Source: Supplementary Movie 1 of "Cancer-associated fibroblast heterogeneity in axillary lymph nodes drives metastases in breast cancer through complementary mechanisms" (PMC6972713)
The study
The authors sort subsets of CAFs, by surface markers, from breast tumours and axillary lymph nodes of patients, grow them as primary cultures and compare their behaviour. Two of the subsets are called CAF-S1 and CAF-S4.

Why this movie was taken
It is part of the basic description of each subset on its own in 3D, without cancer cells. CAF-S1 cells were left in a hanging drop for 4 days to form a spheroid, which was then placed in a drop of 2.5 mg/ml collagen. No drug or gene silencing is mentioned. A companion movie shows a CAF-S4 spheroid. This is a single panel of transmitted light (5× objective), with no fluorescent marker; the dark body is the spheroid and the surrounding field is the collagen gel. Filming began right after the collagen set: one image every 15 min for 42 h, played at 8 frames per second. The field is about 2.4 × 2 mm; no clock or scale bar is visible in the frames supplied.

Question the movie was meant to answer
How do a CAF-S1 spheroid and the collagen around it behave over time?

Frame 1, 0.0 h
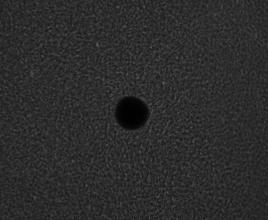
The CAF-S1 fibroblasts start as a compact, self-assembled tissue inside a gel they have not yet remodelled. During four days in a hanging drop, with no surface to spread on, they gathered into a ball about 0.3 mm across, probably held by cadherin contacts, by matrix they secreted themselves and by actomyosin tension that rounds the surface. It is thick and dense enough to block nearly all transmitted light.

Around it lies fibrillar collagen at 2.5 mg/ml, presumably type I. In other work, fibroblasts grip such fibrils through integrins, pull with actomyosin, and so align and compact the gel; they also crawl out along fibrils, widening pores with proteases such as MT1-MMP where needed. Traction and invasion can occur together or separately, and the movie asks which of these this subset does without cancer cells to prompt it: contract the gel, disperse into it, or stay a ball.

At this moment neither has visibly begun. The spheroid's edge is smooth and nearly circular, with no protrusions or escaped cells, and the collagen has a fine texture with no clear radial tracks converging on it. The cells have probably only just begun to contact the fibrils, although single fibrils and thin filopodia would be missed at 5×.

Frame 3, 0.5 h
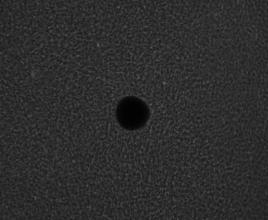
The CAF-S1 spheroid and its gel have barely changed in the first half hour. The ball keeps its diameter of about 0.3 mm and its smooth outline, and no cells or protrusions reach into the collagen. The fine texture of the gel has moved toward the spheroid by no more than about 0.3 µm, so any pull by the cells is still very small.

The lack of immediate recoil or swelling suggests that the tension built up in the hanging drop is still balanced within the ball. The outer cells are probably forming their first integrin adhesions to nearby fibrils and reorganising actin from a cell-cell to a cell-matrix arrangement, but none of that can be resolved here. Traction, once established, should draw the gel inward from all sides and most strongly near the ball, whereas drift would carry gel and spheroid the same way.

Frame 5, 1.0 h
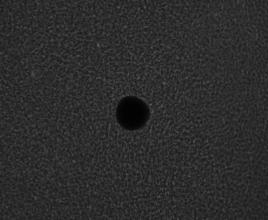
The CAF-S1 fibroblasts have not begun to spread one hour after embedding, but they are probably already starting to pull. The ball remains about 0.3 mm across with a smooth edge and no emerged cells. Once overall drift is allowed for, the collagen texture has crept toward it from all sides, by about 1.3 µm at 0.3 mm from its centre and only about 0.2 µm at 1 mm.

That gradient fits contraction centred on the spheroid, as in other work where tumour spheroids in collagen produce a radially symmetric inward deformation (PMC7192581). Rigid drift would not converge, and general shrinkage of the gel should not weaken with distance, although late setting of fresh collagen could contribute. The displacement is far too small to see by following single specks by eye.

So the outer cells have probably attached to fibrils and engaged actomyosin before any of them visibly polarises to migrate.

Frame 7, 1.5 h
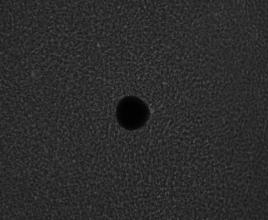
The CAF-S1 spheroid as a whole has not begun to spread, but one spot on its surface may be starting to change. A small bright body, roughly the size of one or a few cells, has become distinct against the margin. It was barely discernible at 1.0 h, is clear by about 1.2 h and is still there at 1.5 h, so it is unlikely to be flicker.

It could be a surface cell bulging or rounding outward, which would refract light differently from the dense ball. A dying cell being shed, or debris stuck to the surface, would look much the same. It has no elongated shape or process reaching into the collagen, so it cannot yet be called invasion.

The rest of the outline stays smooth and the diameter is still about 0.3 mm. Meanwhile the gel keeps creeping inward on every side, by just over 2 µm at 0.3 mm from the centre. The surface cells therefore probably pull weakly but collectively on the collagen while the ball itself holds its shape.

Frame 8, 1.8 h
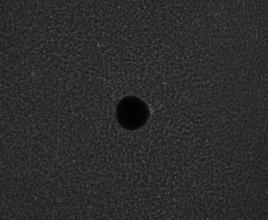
The CAF-S1 spheroid shows no measurable spreading over this quarter hour and keeps its smooth outline, while its pull on the collagen goes on. The gel nearby has now moved inward by nearly 3 µm, about half a micrometre more than at 1.5 h. Surface fibroblasts that hold fibrils and contract without yet crawling would do this.

The small bright body at the margin persists in the same place. Its texture looks slightly more granular, but that is no larger than the flicker between frames. It has neither moved outward nor extended a process along the collagen, as a fibroblast starting to invade would be expected to do eventually. A rounded surface cell, a dying cell or attached debris all still fit. Its persistence shows only that it is a real object.

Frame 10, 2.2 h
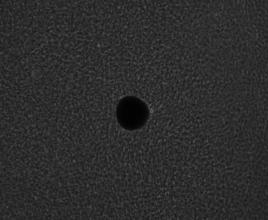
The CAF-S1 spheroid still has no cells or processes visible in the collagen, but it is tightening very slightly. The ball is about 3 µm narrower on average than at 1.2 h, mainly across its width, and its shoulder above the small bright body is a little flatter. Surface actomyosin tension compacting the ball could do this, although the change is small.

The gel supports that reading: at 0.3 mm from the centre it has now been drawn in by about 4 µm, and by less than 1 µm at 1 mm. Ball and matrix therefore move inward together, as expected if contracting surface cells are attached to the fibrils around them.

The small body at the margin now resolves as a rounded, ring-like object beside the dense ball. That shape fits a rounded or dying cell, or debris, better than a fibroblast polarising to invade. A blurred object far out in the gel shifts further than its surroundings, so it may be floating or out of focus.

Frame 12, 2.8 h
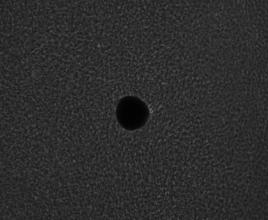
The CAF-S1 spheroid holds its slight narrowing without tightening further, while the surrounding collagen keeps moving in. The ball has stayed near 0.29 mm since 2.2 h, so compaction of the ball has paused. The gel at 0.3 mm from the centre has nevertheless been drawn in by about 5 µm, at roughly 2 µm/h. Surface cells may be reeling in fibrils against a core that resists compression. The shoulder above the small marginal body stays slightly flattened, perhaps a local rearrangement of surface cells.

The marginal body now looks like two or three small rounded pieces clustered along the edge, although its detail blurred at 2.5 h, so an increase in number is uncertain. Rounded or dying cells, blebs from one cell, or attached debris would all fit. None has elongated or moved into the gel, as an invading fibroblast should.

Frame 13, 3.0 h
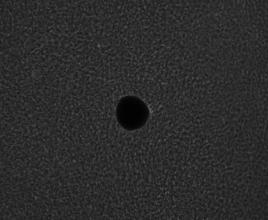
The CAF-S1 fibroblasts have pulled on the collagen for some two hours without yet spreading into it. At three hours the ball's width and height are unchanged to within measurement and no cells are visible in the gel. The gel itself has moved inward by about 6 µm at 0.3 mm from the centre and 1-2 µm at 1 mm, from every direction but somewhat more on the side with the marginal cluster. Individual specks shift by less than their own width, so the pull is easily missed by eye.

The surface shoulder above the cluster looks a little straighter, making the outline slightly angular where it meets the small bodies. Surface cells could be rearranging there or tightening their cortical actomyosin locally, but the difference is close to the limit of resolution and needs to persist.

The cluster itself stays in place, and its separate pieces are less distinct than at 2.8 h, so a count of two or three should not be read as cells dividing or blebbing. It still has no elongated process that would mark an invading fibroblast.

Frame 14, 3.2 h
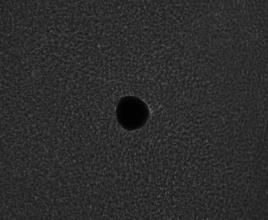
The CAF-S1 spheroid did not visibly spread over this quarter hour, and its cells continue their slow, steady pull on the gel. The ball's width and height match those at 3.0 h, while the collagen nearby moves in by about another half micrometre, to roughly 6 µm in all. Adhesions strong enough to transmit force are therefore probably in place, although migration has not visibly started.

The flattened shoulder above the cluster persists, but the corner where it meets the small bodies looks rounder again, so local tightening at that corner remains unproven. The flattening could be a slow rearrangement of surface cells, or simply the shape the ball now holds.

The cluster stays against the edge with no process reaching into the gel. A faint bright point has appeared on the opposite margin; by itself it is not evidence of a second site of outgrowth.

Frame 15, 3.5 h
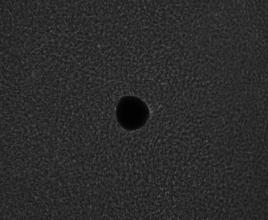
The CAF-S1 spheroid did not visibly spread over this quarter hour, and at 3.5 h its fibroblasts are still pulling in place. Its width and height match those at 3.2 h, while the nearby gel has moved in by close to 7 µm since the start. The pull still weakens with distance, as expected of force spreading outward from the ball through the collagen network.

The cluster is fainter and less sharply divided but stays against the edge. Slight defocus or image noise could explain that as well as a real change, and no process clearly extends from it into the gel. The faint point on the opposite margin is still in the same place, so it may be a second small surface object, such as a rounded cell or debris. It has not grown or elongated and is not evidence of invasion.

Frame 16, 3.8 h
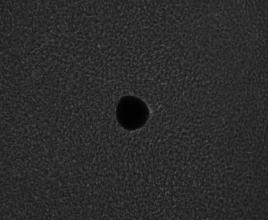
The CAF-S1 fibroblasts keep pulling on the collagen at 3.8 h, still without measurable spreading of the ball. Its width and height match those at 3.5 h. The gel has moved in by about 7 µm at 0.3 mm from the centre and less than 2 µm at 1 mm, so the outer cells exert a collective traction even though no cell has visibly left.

The shoulder above the marginal cluster looks slightly straighter again, as it did at 3.0 h before rounding. Surface cells could be tightening or rearranging there, but a corner that comes and goes is not yet an event. The cluster stays against the edge and looks more pointed, with no clear process reaching into the gel. Some outer cells are probably polarising beneath what this movie can resolve.

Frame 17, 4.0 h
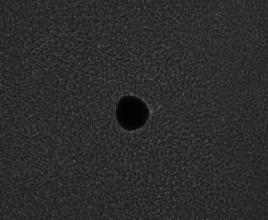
The CAF-S1 spheroid has not clearly dispersed at four hours, and it ends this early phase as a ball that pulls before it spreads. Its width and height are within a few micrometres of those at 3.8 h. The collagen has been drawn in from all sides by about 7 µm at 0.3 mm from the centre and about 2 µm at 1 mm. One sharp speck almost 0.7 mm away has come some 10 µm closer since the first hour, more than its surroundings, so the gel may not deform evenly.

The corner where the shoulder meets the cluster looks rounder again. Whether it reflects tightening by surface cells or measurement flicker cannot be decided from this frame. The cluster is fainter but stays against the edge, slightly pointed, with no clear process entering the gel. It could still be rounded cells or debris, or the base of a first outgrowth.

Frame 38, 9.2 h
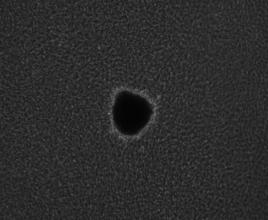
The CAF-S1 spheroid has switched from pulling in place to spreading: its outer fibroblasts now move into the collagen while the traction continues. The dense body has grown from about 0.29 to 0.34 mm across and nearly 0.38 mm along its longer axis, slowly at first and at about 10 µm/h after 6 h. Short projections appeared first beside the marginal cluster, and an uneven fringe, roughly 50-80 µm deep, then formed around almost the whole margin. Cells or processes advancing along fibrils probably produce it, although compacted collagen could contribute. Division alone is unlikely to enlarge the ball this much in five hours; collective outward movement, loosening or flattening fits better.

The gel meanwhile moves the other way. Since the start it has been drawn in by about 10 µm at 0.4-0.6 mm from the centre and 3-4 µm at 1 mm, on all sides. Cells crawling out while hauling fibrils inward would produce this pair of motions.

The margin has become angular, suggesting that cells advance unevenly or pull harder at some points, and the corner beside the cluster is now a persistent site of outgrowth.

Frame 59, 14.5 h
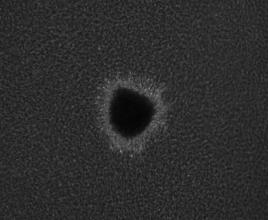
The CAF-S1 fibroblasts are now invading the collagen collectively on all sides. The fringe deepens fairly steadily from about 50-80 µm to roughly 150 µm, its front advancing at about 20 µm/h. By 13.5 h it has resolved into fine radial spikes, as expected of elongated fibroblasts with leading processes. They are probably pulling themselves along fibrils through integrins and actomyosin, and may be widening pores with proteases. This makes compacted collagen unlikely to account for the whole fringe, though aligned fibrils could add to the striation.

The dense core widens further, to just over 0.4 mm, and its edge blurs. It also lets more light through, from about 9% of the background to 17%. Loosening, flattening or loss of cells from the ball could explain both, though light scattered by cells around it may add.

The gel ahead of the front keeps moving inward: since the start it has shifted by about 12 µm at 0.5-0.65 mm and about 5 µm beyond 0.9 mm. Invasion and traction therefore occur together.

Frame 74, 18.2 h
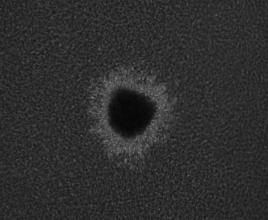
The CAF-S1 fibroblasts keep invading on every side, somewhat more slowly than before. The front advances another 50-60 µm on average in under four hours, about 13-17 µm/h, leaving a fringe about 190-220 µm deep, and nearer 250 µm on the side opposite the flattened shoulder. Sustained advance at this pace fits crawling cells better than growth by division.

The outer edge is now ragged and thins outward. A few fine strands run ahead of the denser band, as expected if the fastest cells lead while others follow, perhaps along fibrils the leaders have aligned or pores they have widened. Single cells and fibrils cannot be separated at 5×.

The core still widens slightly, to about 0.42 mm, and its edge softens. It continues to lighten, to about 20% of the background, so it may be loosening or losing cells faster than they are replaced.

The gel ahead of the front creeps in by a further 2 µm or so, to about 14 µm at 0.5-0.65 mm since the start. The cells thus disperse and contract the matrix at the same time.

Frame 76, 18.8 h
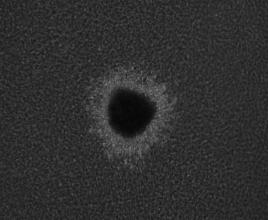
The CAF-S1 fibroblasts continue to invade, but half an hour is short compared with their crawling speed, so the gain is small and uneven. The front moves by only about 5 µm on average, which is within measurement error along most of the margin, and perhaps 10 µm on the two flanks. Beyond the angular corner of the core, a fine, slightly curved strand already present at 18.2 h stays in place at the outer edge and becomes a little more distinct. It is probably a leading cell or a short chain of cells bending along local fibrils, although aligned collagen or a shift in focus could also sharpen it.

The core stays about 0.42 mm wide, so outward movement and any loosening or division within it do not change its outline measurably over this time. The slow inward creep of the gel would amount to well under a micrometre in half an hour, too little to judge here.

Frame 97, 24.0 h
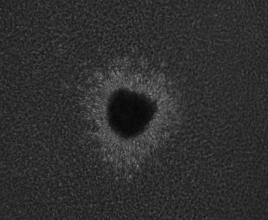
The CAF-S1 fibroblasts keep dispersing into the collagen, and the invading population is spreading out as well as advancing. The front gains about 80-100 µm toward and opposite the flattened shoulder, but only about 40-50 µm on the two flanks, or roughly 8-20 µm/h, a similar average pace to that before 18 h.

Opposite the shoulder, a bright body at the tip of the fringe is distinct from about 21 h and moves out by some 50 µm before pausing near 23 h, as a leading cell would. From about 22 h a fainter isolated body appears well ahead of the fringe on a flank and shifts outward by 30-40 µm; it may be a cell that has broken away. The curved strand beyond the angular corner loses its distinctness after about 20.5 h, so it may have been overtaken by followers or left focus.

The core stays about 0.42 mm wide but keeps lightening, from about 20% to 27% of the background, so it is probably thinning or loosening as cells leave. Ahead of the front the gel has now moved in by about 13 µm at 0.65-0.9 mm and 7 µm farther out, so traction reaches well beyond the cells.

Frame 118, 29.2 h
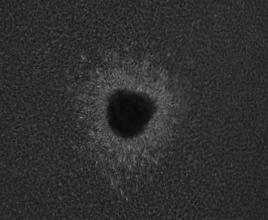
The CAF-S1 fibroblasts keep moving outward, and the most advanced are now thinning into separate cells or short strands. Opposite the flattened shoulder, the body that led the fringe advances about 200 µm in five hours, near 35-40 µm/h. By 29.2 h fine oblique strands trail back from it toward the fringe, as expected of an elongated leading fibroblast with followers using the same fibrils, although aligned collagen would look similar. Its sustained path supports active migration over drifting debris. Another bright body emerges on a flank by 27.5 h and also moves outward.

The dense part of the fringe advances more slowly, by only about 35 µm on average, and its faint outer part by about 70 µm, so leaders are outrunning the bulk of the cells.

The core stays about 0.42 mm wide and no longer widens; its pointed corner becomes blunter, perhaps as cells leave it or local tension relaxes. Even as leaders move out, the gel continues inward, by about 16 µm at 0.65-0.9 mm and 9 µm beyond that since the start.

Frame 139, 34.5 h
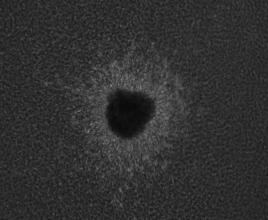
The CAF-S1 fibroblasts continue to disperse, and leading cells or strands now reach far ahead of the bulk on more than one side. On the flank beside the pointed corner and around the flattened shoulder the front gains very roughly 35-100 µm in five hours, or 7-20 µm/h. On the other flank a thin strand extends about 0.8 mm from the spheroid's centre; its tip is recognisable by about 32 h, moves out by some 35 µm in the next hour, then pauses. The strand is probably elongated fibroblasts in file along shared fibrils, though aligned collagen could look the same.

Opposite the shoulder, the earlier leader seems to continue toward the edge of the field, then becomes untraceable; the clearer bodies behind it are probably followers. Other bright bodies appear and vanish, perhaps by leaving focus.

The core stays about 0.42 mm wide, but its shoulder becomes slightly indented and fuzzy, perhaps as cells leave or pull unevenly there. It is also a little lighter again, at about 31% of the background, which fits slow depletion or loosening. The distant gel has now moved in by about 10 µm beyond 0.9 mm.

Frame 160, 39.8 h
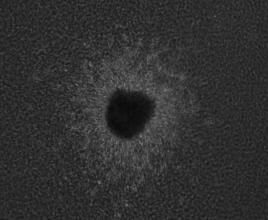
The CAF-S1 fibroblasts are still dispersing, with the bulk following the leaders outward while the front becomes patchier. The fringe gains very roughly 50-100 µm on most sides in five hours, or 10-20 µm/h. Opposite the flattened shoulder, the trailing bodies move out about 80 µm or slightly more, near 15-20 µm/h, well below the earlier leader's pace, and separate bright bodies appear around them, probably individual cells.

Beyond the pointed corner, an oblique curved band emerges from about 38 h, running across the radial direction. Cells may be turning there along local fibrils, or transiently aligned. On the opposite flank the long strand fades after about 36 h, but its faint tip can be followed outward from about 0.80 to 0.89 mm. A fixed collagen track would not travel, so a moving cell is likelier.

The core remains about 0.42-0.43 mm wide, its shoulder finely serrated, perhaps where cells are still leaving. It lightens only slowly now, to about a third of the background. The gel beyond the front keeps creeping in, by about 12 µm beyond 0.9 mm since the start, so dispersal dominates but traction persists.

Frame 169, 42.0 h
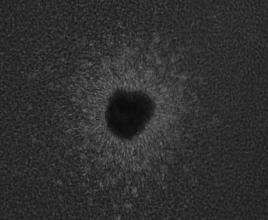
The CAF-S1 fibroblasts are still dispersing as filming ends, although two hours bring little measurable advance of the faint front. Opposite the flattened shoulder, one trailing body moves outward about 20 µm, near 10 µm/h, while the one ahead barely moves and a brighter neighbour fades by 40.5 h, perhaps by leaving focus. The cells probably advance unevenly, pausing or turning between pulls on the fibrils.

Beyond the pointed corner, the oblique band breaks up into a short streak, so transiently aligned cells are the likelier explanation for it.

The core is still about 0.42-0.43 mm wide but now passes about a third of the background light, against 3% at the start, so it has probably thinned or loosened while supplying the fringe. The fringe beside it is still finely radial, as expected if cells there remain elongated along outward paths. With the fringe now roughly 0.35-0.5 mm deep, this CAF-S1 spheroid has invaded without cancer cells present, after several hours without visible spreading. It has also contracted the gel modestly, drawing it in by about 20 µm at 0.65-0.9 mm and 13 µm beyond.

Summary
CAF-S1 fibroblasts that self-assembled into a compact ball first pulled on the collagen and then invaded it. For about four hours the ball stayed near 0.3 mm wide with a nearly smooth edge, apart from small bodies on one side. Yet from about the first hour the gel crept toward it from all sides, by about 7 µm at 0.3 mm from its centre by 4 h and less farther away. The outer cells had therefore probably built integrin adhesions and engaged actomyosin before they spread. Between 4 and 9.2 h, faster after about 6 h, the body widened and a fringe roughly 50-80 µm deep formed. By 13.5 h this had resolved into radial spikes, as expected of elongated cells pulling themselves along fibrils, perhaps with proteases widening pores. The front advanced at about 20 µm/h at first and roughly 10-17 µm/h later, unevenly. From about 21 h, possible leaders separated from the bulk. By 42 h the fringe was roughly 0.35-0.5 mm deep and patchy outside, while the core, about 0.42 mm wide, had become steadily lighter. Division may have contributed, but no mitosis could be resolved.

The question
The movie answers for both spheroid and collagen. This CAF-S1 spheroid does not stay compact: after several hours without visible spreading (smooth edge at 0.0-3.8 h), its cells disperse outward on all sides (fringe at 18.8 h, broad and sparse at 42.0 h), without cancer cells present. The outline of the core does not shrink.

The collagen is also contracted, modestly. Its texture and most traceable specks move inward from every direction and less with distance, reaching about 20 µm at 0.65-0.9 mm and 13 µm beyond by 42 h. This resembles the radial inward deformation measured around tumour spheroids in collagen (PMC7192581) and is hard to explain by drift or uniform gel shrinkage. It is too small to notice by eye. Fibril alignment and degradation near the cells remain unmeasured, because fibrils are unresolved at 5×.

In the companion movie, the CAF-S4 spheroid draws the gel in several times farther, about 75-85 µm at these distances, and forms a shallower, later fringe. With one spheroid of each, the contrast (more dispersal, less contraction in CAF-S1) is suggestive only.

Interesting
The surface cells pull before they spread. The inward creep is well supported, but that it comes from actomyosin at the spheroid surface is inferred. Embedded beads, with a myosin or integrin blocker given before embedding, would test it.

The core widens from about 0.29 to 0.42 mm by 18 h, then keeps its width, while its brightness rises from 3% to about 34% of the background. The CAF-S4 core instead darkens. Loss of cells, flattening or loosening could explain this, though light scattered by the fringe may add. Light-sheet imaging of labelled nuclei, with EdU or a division blocker, would separate these.

Outgrowth first appeared beside the small bodies seen on the margin from about 1.2 h, where the core later became pointed. Local cell loss or a weak spot in the surface might favour exit, but with one spheroid this may be chance. Many spheroids with a death marker and a membrane label would test it.

One body beyond the fringe moved at 35-40 µm/h from 24 to 29.2 h, while the bulk advanced more slowly. Leaders may make tracks that others follow. Confidence is low, since cells and fibrils cannot be separated. Mosaic labelling with collagen reflection imaging, plus inhibition of MT1-MMP or myosin, would test it.

